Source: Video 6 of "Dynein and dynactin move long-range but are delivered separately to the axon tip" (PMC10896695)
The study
The authors differentiate human stem cells into excitatory cortical neurons (iNeurons) with inducible NGN2, tag dynein and its partner proteins at their own genes, and film them live in axons at near-single-molecule level. Neurons grow in microfluidic devices whose 500 µm grooves separate the axon tips from the cell bodies.

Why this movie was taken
It is one of a set filming different dynein-associated proteins in the same way. Here the regulator NDEL1 carries a HaloTag (homozygous human embryonic stem cell line), in neurons 21–23 days after induction. The dye JFX 554 (200 nM) was added only to the axon-tip compartment, and imaging was at the cell-body end of the device. Single panel; the orange-yellow signal is dye-labelled NDEL1, brighter meaning more signal. HILO illumination, 2 frames per second, 30 ms exposure; 361 frames, about 3 min. Scale bar 10 µm. No clock is printed, and the frames do not mark which end faces the cell bodies.

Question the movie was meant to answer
How does labelled NDEL1 behave in this part of the axon: does it move, and if so in which direction, how far and how often?

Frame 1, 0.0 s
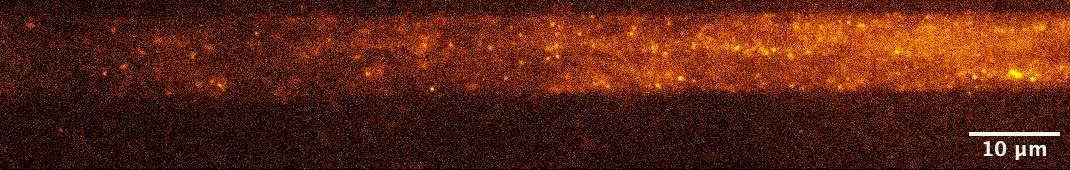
The system is a bundle of human cortical axons running through a microfluidic groove, where dynein carries cargo along microtubules. Axonal microtubules are known to point their plus ends toward the tip, so dynein walks toward the cell body while kinesins run outward. NDEL1 is a dynein regulator: in other work it binds dynein and its partner LIS1, and helps control how active motor complexes form. Whether it rides with dynein over long distances or only acts locally is less certain, and this experiment probes that. Because dye was given only at the axon tips, HaloTag-NDEL1 labelled here most simply came from the far end, hundreds of micrometres away, unless some dye spread along the groove or inside the axons.

At this moment the axons already hold labelled NDEL1 in two forms: a diffuse haze, probably soluble or unresolved protein, and scattered small puncta, likely NDEL1 gathered on motor complexes, cargoes or microtubules. A few brighter spots may hold many copies. The haze strengthens toward one end, which could mean more labelled protein, more axons in focus or uneven HILO illumination, so it does not identify the cell-body side. One frame cannot show which puncta are moving, or which way.

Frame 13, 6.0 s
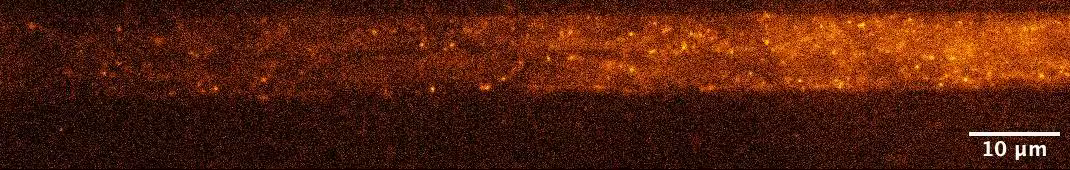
The axons contain labelled NDEL1 in at least two behaviours: a few spots hold their place while many others rearrange within a second. One punctum at the bundle's edge stays put for all 6 s, as would NDEL1 on a paused cargo or anchored complex. A faint fixed spot outside the bundle, however, warns that some stationary signal may be dye stuck to the surface.

The brightest NDEL1 cluster, near the stronger-haze end, shifts about 2 µm toward the dimmer end over the first 2 s and then loses its compact form. That pace, about 1 µm/s, fits motor-driven transport, though separate particles crossing in neighbouring axons could look similar. Its direction cannot yet be called retrograde, because the cell-body side is unknown.

Elsewhere, spots appear and vanish too quickly to link at this spacing; movement, binding and release, or loss of focus could each explain it. The haze persists, consistent with a large soluble or unresolved pool.

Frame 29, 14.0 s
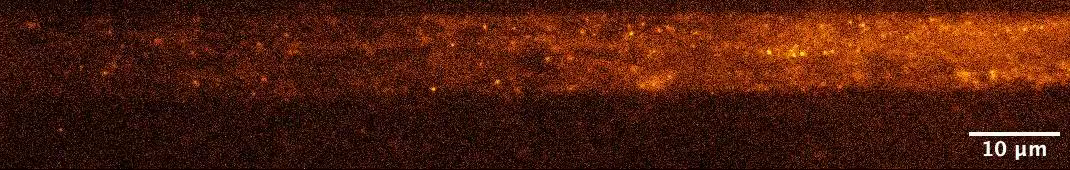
Labelled NDEL1 still shows two behaviours here, long-lived immobile spots and a rapidly changing population, but no run that can be followed clearly from frame to frame. The punctum at the bundle's edge has now held its place for 14 s, and a few others stay put for several seconds, which fits NDEL1 on paused cargo or anchored complexes, or stuck dye.

Elsewhere, NDEL1 gathers briefly in short rows along the axon axis. A streak about 4 µm long in the brighter part of the bundle breaks up within a second, and by 14 s another row of puncta spans about 7 µm nearby. A hazy patch also appears at the bundle edge. At 1 µm/s a motor moves only 0.03 µm per exposure, so transport cannot smear one particle into these shapes. Several particles, loosely bound or diffusing NDEL1, or out-of-focus signal are likelier. Such transient groups weaken the earlier case for motor-driven movement of the brightest cluster.

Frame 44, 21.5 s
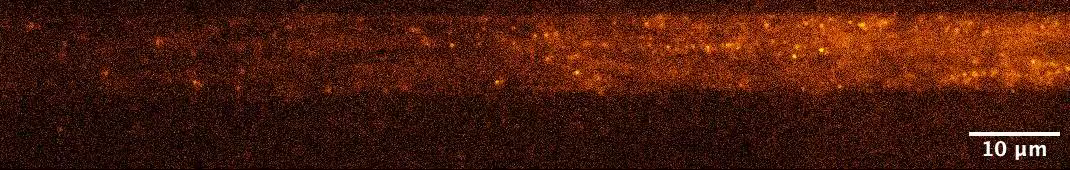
Labelled NDEL1 behaves here mostly as a population that stays put or exchanges locally, with still no directed run that can be followed. One long-held punctum at the bundle's edge, in place since the start, keeps its full brightness to 16.5 s and is gone half a second later, with no track leading away. So abrupt a loss fits bleaching of one or very few dye molecules, or release, better than a gradual drift out of focus. A neighbouring punctum holds its position throughout, as do several in the dimmer part of the bundle.

The converse also happens: an NDEL1 spot appears in the middle stretch by about 18 s, is brightest at 19 s, then keeps the same position, somewhat dimmer, to 21.5 s. That resembles capture onto something fixed, perhaps a microtubule or paused cargo, though a particle could have arrived and stopped unnoticed.

The earlier row and hazy patch disperse by 15 s, and another row forms in a different stretch by 21.5 s. Such turnover fits NDEL1 diffusing or binding briefly, although faint fast transport in the crowded bright stretch could be missed.

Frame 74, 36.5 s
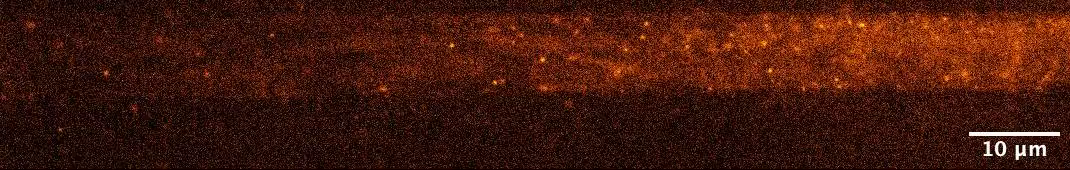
Labelled NDEL1 now separates into a stable immobile set and a fast-exchanging population, and I still see no sustained fast run. Several puncta, including the remaining one at the bundle's edge and others in the dimmer stretch, keep their places for the full 15 s. Another appears early on, near the brighter part, and stays for about 10 s, as capture onto a fixed site would look. Some NDEL1 is not completely rigid: one punctum creeps roughly 0.5 µm toward the dimmer end, far too slowly for ordinary dynein transport. In the brighter half, another spot probably slides about 3 µm the same way between 23 and 33.5 s, at roughly 0.3 µm/s. Loosely tethered complexes or slowly drifting cargo could do this.

Around the persistent edge punctum, a row of NDEL1 spots several micrometres long is present until 26.5 s, then disperses while that punctum remains. This favours brief binding over movement of the whole row. One spot may shift about 2 µm toward the dimmer end between 26.5 and 29 s, but replacement by another is equally plausible.

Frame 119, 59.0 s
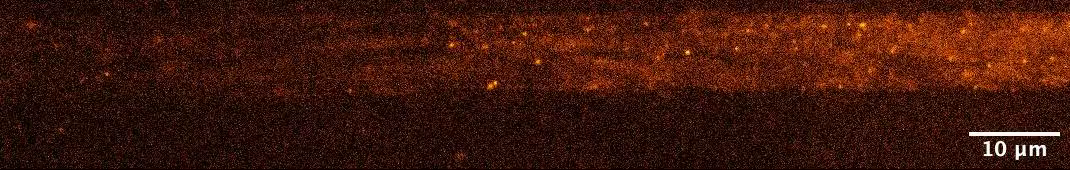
Labelled NDEL1 now shows short directed movements among its fixed sites. In the dimmer half, one spot travels about 5 µm toward the dimmer end between 46.5 and 50.5 s, about 1.3 µm/s, which fits motor-driven transport. A second covers about 2.9 µm the same way from 49 to 54 s at a steadier 0.6 µm/s. Both are then lost.

The punctum at the bundle's edge is steady until 55 s, when spots flank it on both sides. The one on its dimmer side glides about 1 µm toward the brighter end and by 57 s lies against it, so at 59 s the site is brighter and double. NDEL1 moving against the prevailing direction could be on a kinesin-linked or loosely tethered cargo. Its stop beside the edge punctum looks like a pause or docking, though two neighbouring axons could supply the overlap. A second punctum also gains a close neighbour at 48 s, then returns to a dimmer single spot in its old place.

Another punctum creeps about 0.6 µm toward the dimmer end over 22.5 s, while the edge punctum barely shifts, which argues against stage drift. At about 0.03 µm/s, this could be a slowly dragged or loosely tethered complex. In the brighter part, intense spots and a short row at 40 s disperse by 44 s.

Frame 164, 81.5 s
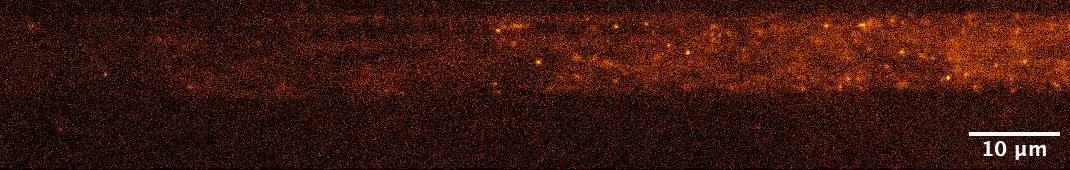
NDEL1 now makes a sustained long-range run. A bright NDEL1 spot appears in the brightest stretch by about 61.5 s and follows the bundle's edge toward the dimmer end, covering about 41 µm between 63 and 78 s, or 2.8 µm/s. It can be followed almost continuously along one line, which rules out chance replacement, and diffusion would not be this steady. It most likely rides a motor-driven cargo. The speed is brisk: signalling endosomes in motor-neuron axons average about 1.4 to 1.9 µm/s (PMC7054680). From 79 s it slows to below 1 µm/s, and by 81.5 s it lies next to the fixed edge punctum, having come about 50 µm.

Because dye entered at the tips, this particle probably came from there, making its direction retrograde and dynein its likely motor. In companion films of dynein and LIS1 described as retrograde, particles also run from stronger toward weaker haze, which supports this. Such a long ride is notable, since in reconstituted systems most moving dynein complexes have already lost the related protein Nde1 (PMC10632352).

The spot that joined the edge punctum stays beside it until 61 s and is gone half a second later without passing on, so a pause ended by bleaching or release is likelier than a passing particle. The edge punctum itself drops to about a third of its brightness in one step at 65.5 s. Several other NDEL1 puncta hold their sites throughout, so the run is not sample drift.

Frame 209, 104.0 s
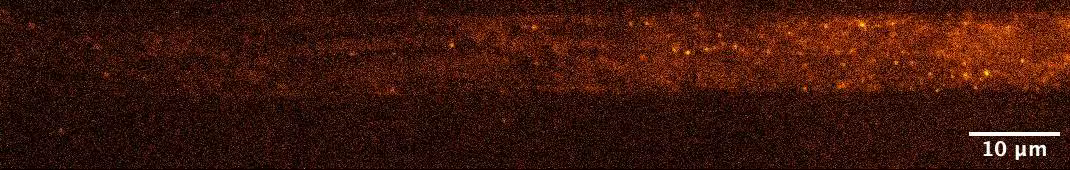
The long NDEL1 run resumes after its near-stop. A spot leaves the edge punctum at about 83.5 s along the same line and covers about 17 µm more toward the dimmer end by 91 s, at 2.4 µm/s, growing faint at the end. It is almost certainly the same particle, so the whole run spans about 70 µm in 30 s. A cargo that slows and then continues the same way fits a motor team meeting an obstacle or briefly losing its grip on the track, rather than reversing.

Elsewhere NDEL1 again divides between durable sites and a pool that rearranges every few seconds. Several puncta hold their places for all 22.5 s. One, midway along the bundle, is unchanged until other spots flank it at 100 and 104 s. A brighter one near the bundle's edge becomes double at 85 s, then single by 89 s at its original site, which fits a passing particle or brief binding.

The fixed set also turns over. A site that fell dark at about 76 s is lit again from 91 s, in exactly the same place, and stays so to 104 s: either new NDEL1 was captured there, or the dye had gone dark and recovered. Another punctum dims by 89 s and is hard to find by 104 s, through release, bleaching or defocus.

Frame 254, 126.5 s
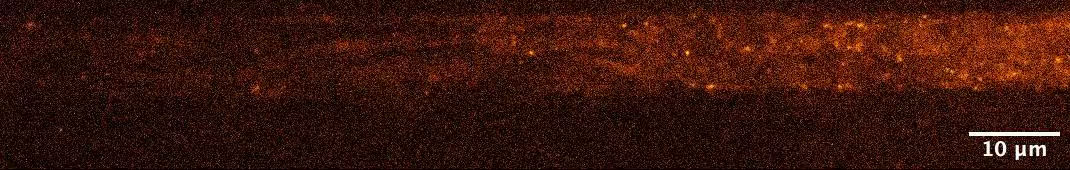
A second clear NDEL1 run crosses the brightest stretch. From 109 to 118 s one bright spot travels about 13 µm toward the dimmer end, averaging 1.5 µm/s: fast at first (about 2.4 µm/s), slowing to below 1 µm/s between 112.5 and 114.5 s, then picking up again until it fades. The direction matches the earlier long run, and the pause-and-go rhythm is what a motor-driven cargo would show, so dynein is again the likely motor if this is the cell-body direction.

NDEL1 keeps its durable sites meanwhile. At least three puncta hold their positions for the full 22.5 s, so the axons themselves are not sliding. One in the dimmer half stays in place until 115 s, then is gone by 119 s, through departure, release or bleaching.

Midway along, another punctum appears to creep about 1.8 µm the opposite way from 119 to 126.5 s, slowing from roughly 0.3 to 0.2 µm/s. That could be kinesin-linked cargo, a tug between opposing motors or a tethered complex drifting; it is too slow for ordinary fast transport. Hazy patches at 108 s disperse by 111.5 s, again suggesting brief local gathering.

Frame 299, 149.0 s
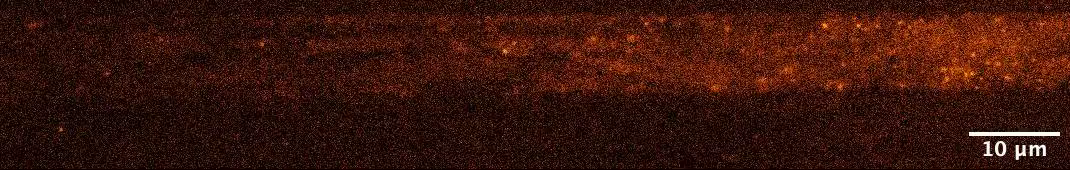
A third NDEL1 run, fainter than the others, passes along one edge of the dimmer half: from 140 to 146.5 s a spot travels about 12 µm toward the dimmer end at 1.8 µm/s. It shares the direction and speed range of the earlier runs, so it is most simply another motor-driven, probably retrograde, particle.

The slow punctum midway along the bundle, probably the one that was creeping toward the brighter end at 126.5 s, now moves both ways. From 131 to 140 s it goes about 4.7 µm toward the dimmer end at roughly 0.5 µm/s, comes back nearly 3 µm by 147 s, then slips about 1 µm toward the dimmer end again. As it leaves, a second NDEL1 spot next to it moves the other way, about 3 µm toward the brighter end between 131 and 136.5 s (0.6 µm/s), before turning back and being lost. A third, dimmer spot stays near the starting point until about 137 s. One assembly may have come apart, or three particles in neighbouring axons may have overlapped. Cargo carrying opposing motors, as late endosomes do in other work, could reverse like this, as could a complex diffusing along its track.

Several puncta along one edge of the brighter half keep their sites, as does the stuck spot outside, so the sample is not drifting. Another punctum keeps full brightness until 137 s and is gone half a second later, probably by bleaching or release.

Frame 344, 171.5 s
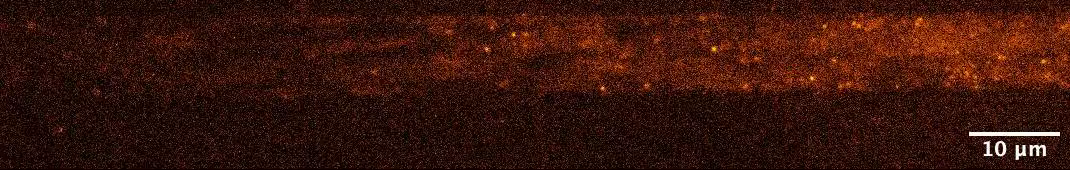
The slow NDEL1 punctum midway along the bundle keeps shuttling back and forth. From its site at 149 s it reverses repeatedly, in swings of about 1 to 2.5 µm, ending roughly 2 µm nearer the dimmer end. Its displacements grow with time as random motion would over the first second or two and then more slowly, so confined or one-dimensional diffusion of a complex along its track now explains it at least as well as cargo with opposing motors. Several edge puncta in the brighter half keep their places, so sample drift is not the cause.

Directed movement continues elsewhere, again toward the dimmer end. In the brightest stretch, one NDEL1 spot draws away from a neighbour that stays put and covers about 3.5 µm between 160 and 166 s, roughly 0.6 µm/s. In the dimmer half, a very faint spot probably covers about 6 µm at 1.4 µm/s between 159.5 and 163.5 s.

Another NDEL1 punctum settles near the slow one by 164 s and stays to 171.5 s, as capture or a pause would look. However, a faint spot also appears outside the bundle at about 156 s, holds still to 171 s and then fades, so brief attachment to the surface can mimic such arrivals. Isolated bright spots in the brighter half at 156.5 and 171.5 s may be passing particles, but their direction cannot be assigned.

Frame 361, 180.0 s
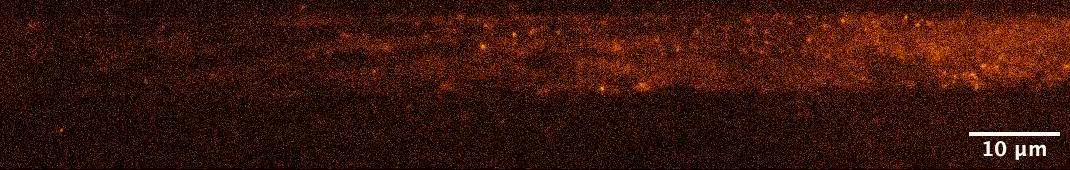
The slow NDEL1 punctum midway along the bundle ends the recording still wandering, within about 1.8 µm. It moves toward the brighter end until about 177 s, then returns past its 171.5 s position by 180 s. Its neighbour less than 4 µm away stays fixed, as does the edge punctum, so this is not sample drift. Such confinement favours a loosely tethered or track-bound diffusing complex, though cargo with opposing motors remains possible.

Nearby, a fainter NDEL1 spot shifts about 2.7 µm toward the dimmer end from 172 to 174 s, about 1.4 µm/s, holds there until about 176 s, and is gone by 177 s. That fits a short motor-driven run and pause. Farther toward the brighter end, bright spots at 171.5, 174.5, 176 and 177 s lie along a similar path, but none is traceable at 173 s and the last lies backward, so several particles are likelier.

Overall, NDEL1 does travel here: three clear runs of about 12 to 70 µm in three minutes, all toward the dimmer end and probably retrograde, against only short, slow movements the other way. Most bright puncta nonetheless stay at fixed sites or exchange locally, so long-range runs are a minority of what labelled NDEL1 does.

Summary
In these axons, dynein carries cargo along microtubules toward the cell body, and NDEL1 is known to help regulate it. Dye was added at the tips, so most labelled NDEL1 here probably came from there, although dye spread is not excluded. From 0 s, NDEL1 formed a diffuse pool and scattered puncta. Some puncta kept their sites for tens of seconds, and several of these vanished within half a second at full brightness, while other spots appeared briefly or formed short-lived rows (14 to 26.5 s). This suggests a mixture of bound, exchanging and passing protein. Three particles made clear long runs, all toward the dimmer end: about 70 µm at 61.5 to 91 s, at 2.4 to 2.8 µm/s with a near-stop at 79 to 83.5 s; about 13 µm at 109 to 118 s (1.5 µm/s); and about 12 µm at 140 to 146.5 s (1.8 µm/s). Their steadiness and speed point to motors. Shorter shifts the same way occurred at 46.5 to 50.5, 49 to 54, 160 to 166 and 172 to 174 s. From about 119 s, another punctum wandered slowly in both directions. The haze fell by roughly 40% in the brighter parts, mostly in the first minute, probably from bleaching, so disappearances need not mean release.

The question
NDEL1 does move, and over long distances. Direction: all three clear runs and most shorter shifts go from stronger toward weaker haze. The frames do not mark the cell-body side, but tip labelling makes this probably retrograde, and particles in companion films of dynein and LIS1 described as retrograde also run away from the stronger haze. Movement the other way was short and slow: about 1 µm at 55 to 57 s and 3 µm at 131 to 136.5 s, apart from the wandering punctum. Distance: about 12 to 70 µm for the clear runs, each a minimum because particles enter the field or fade. Frequency: three clear runs in three minutes across the whole bundle, about one per minute, with four shorter shifts and one fainter probable run (about 6 µm at 159.5 to 163.5 s). Faint particles in the bright haze would be missed, so this too is a minimum. Most bright puncta do not run.

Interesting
1. NDEL1 can stay with a moving particle for 30 s and 70 µm. With purified proteins, fewer than 10% of moving dynein-dynactin complexes carried the related Nde1, although half kept it at the start of movement when LIS1 was present (PMC10632352). In axons NDEL1 may be held through LIS1 or on the cargo itself; the movie cannot tell. I am confident of the run, not of the motor. Two-colour imaging with dynein or LIS1, and acute dynein inhibition, would test it.

2. Some NDEL1 puncta stay at one site for tens of seconds, while others arrive or vanish there. These could be paused cargoes or anchored complexes. I am confident they are immobile, but not of their identity, because stuck dye looks similar. Abrupt loss at full brightness suggests few dye molecules in some of them. Untagged neurons given dye, and endosome markers, would test this.

3. The slow punctum midway along the bundle wanders over a few micrometres with reversals (about 119 to 180 s). After 140 s its displacements grow like random motion and then level off, with an apparent diffusion coefficient near 0.2 µm²/s, which favours a confined or track-bound diffusing complex. Its 4.7 µm shift at 131 to 140 s, as a neighbour moved the other way, could still involve opposing motors. Dynein or kinesin inhibition would help separate these.

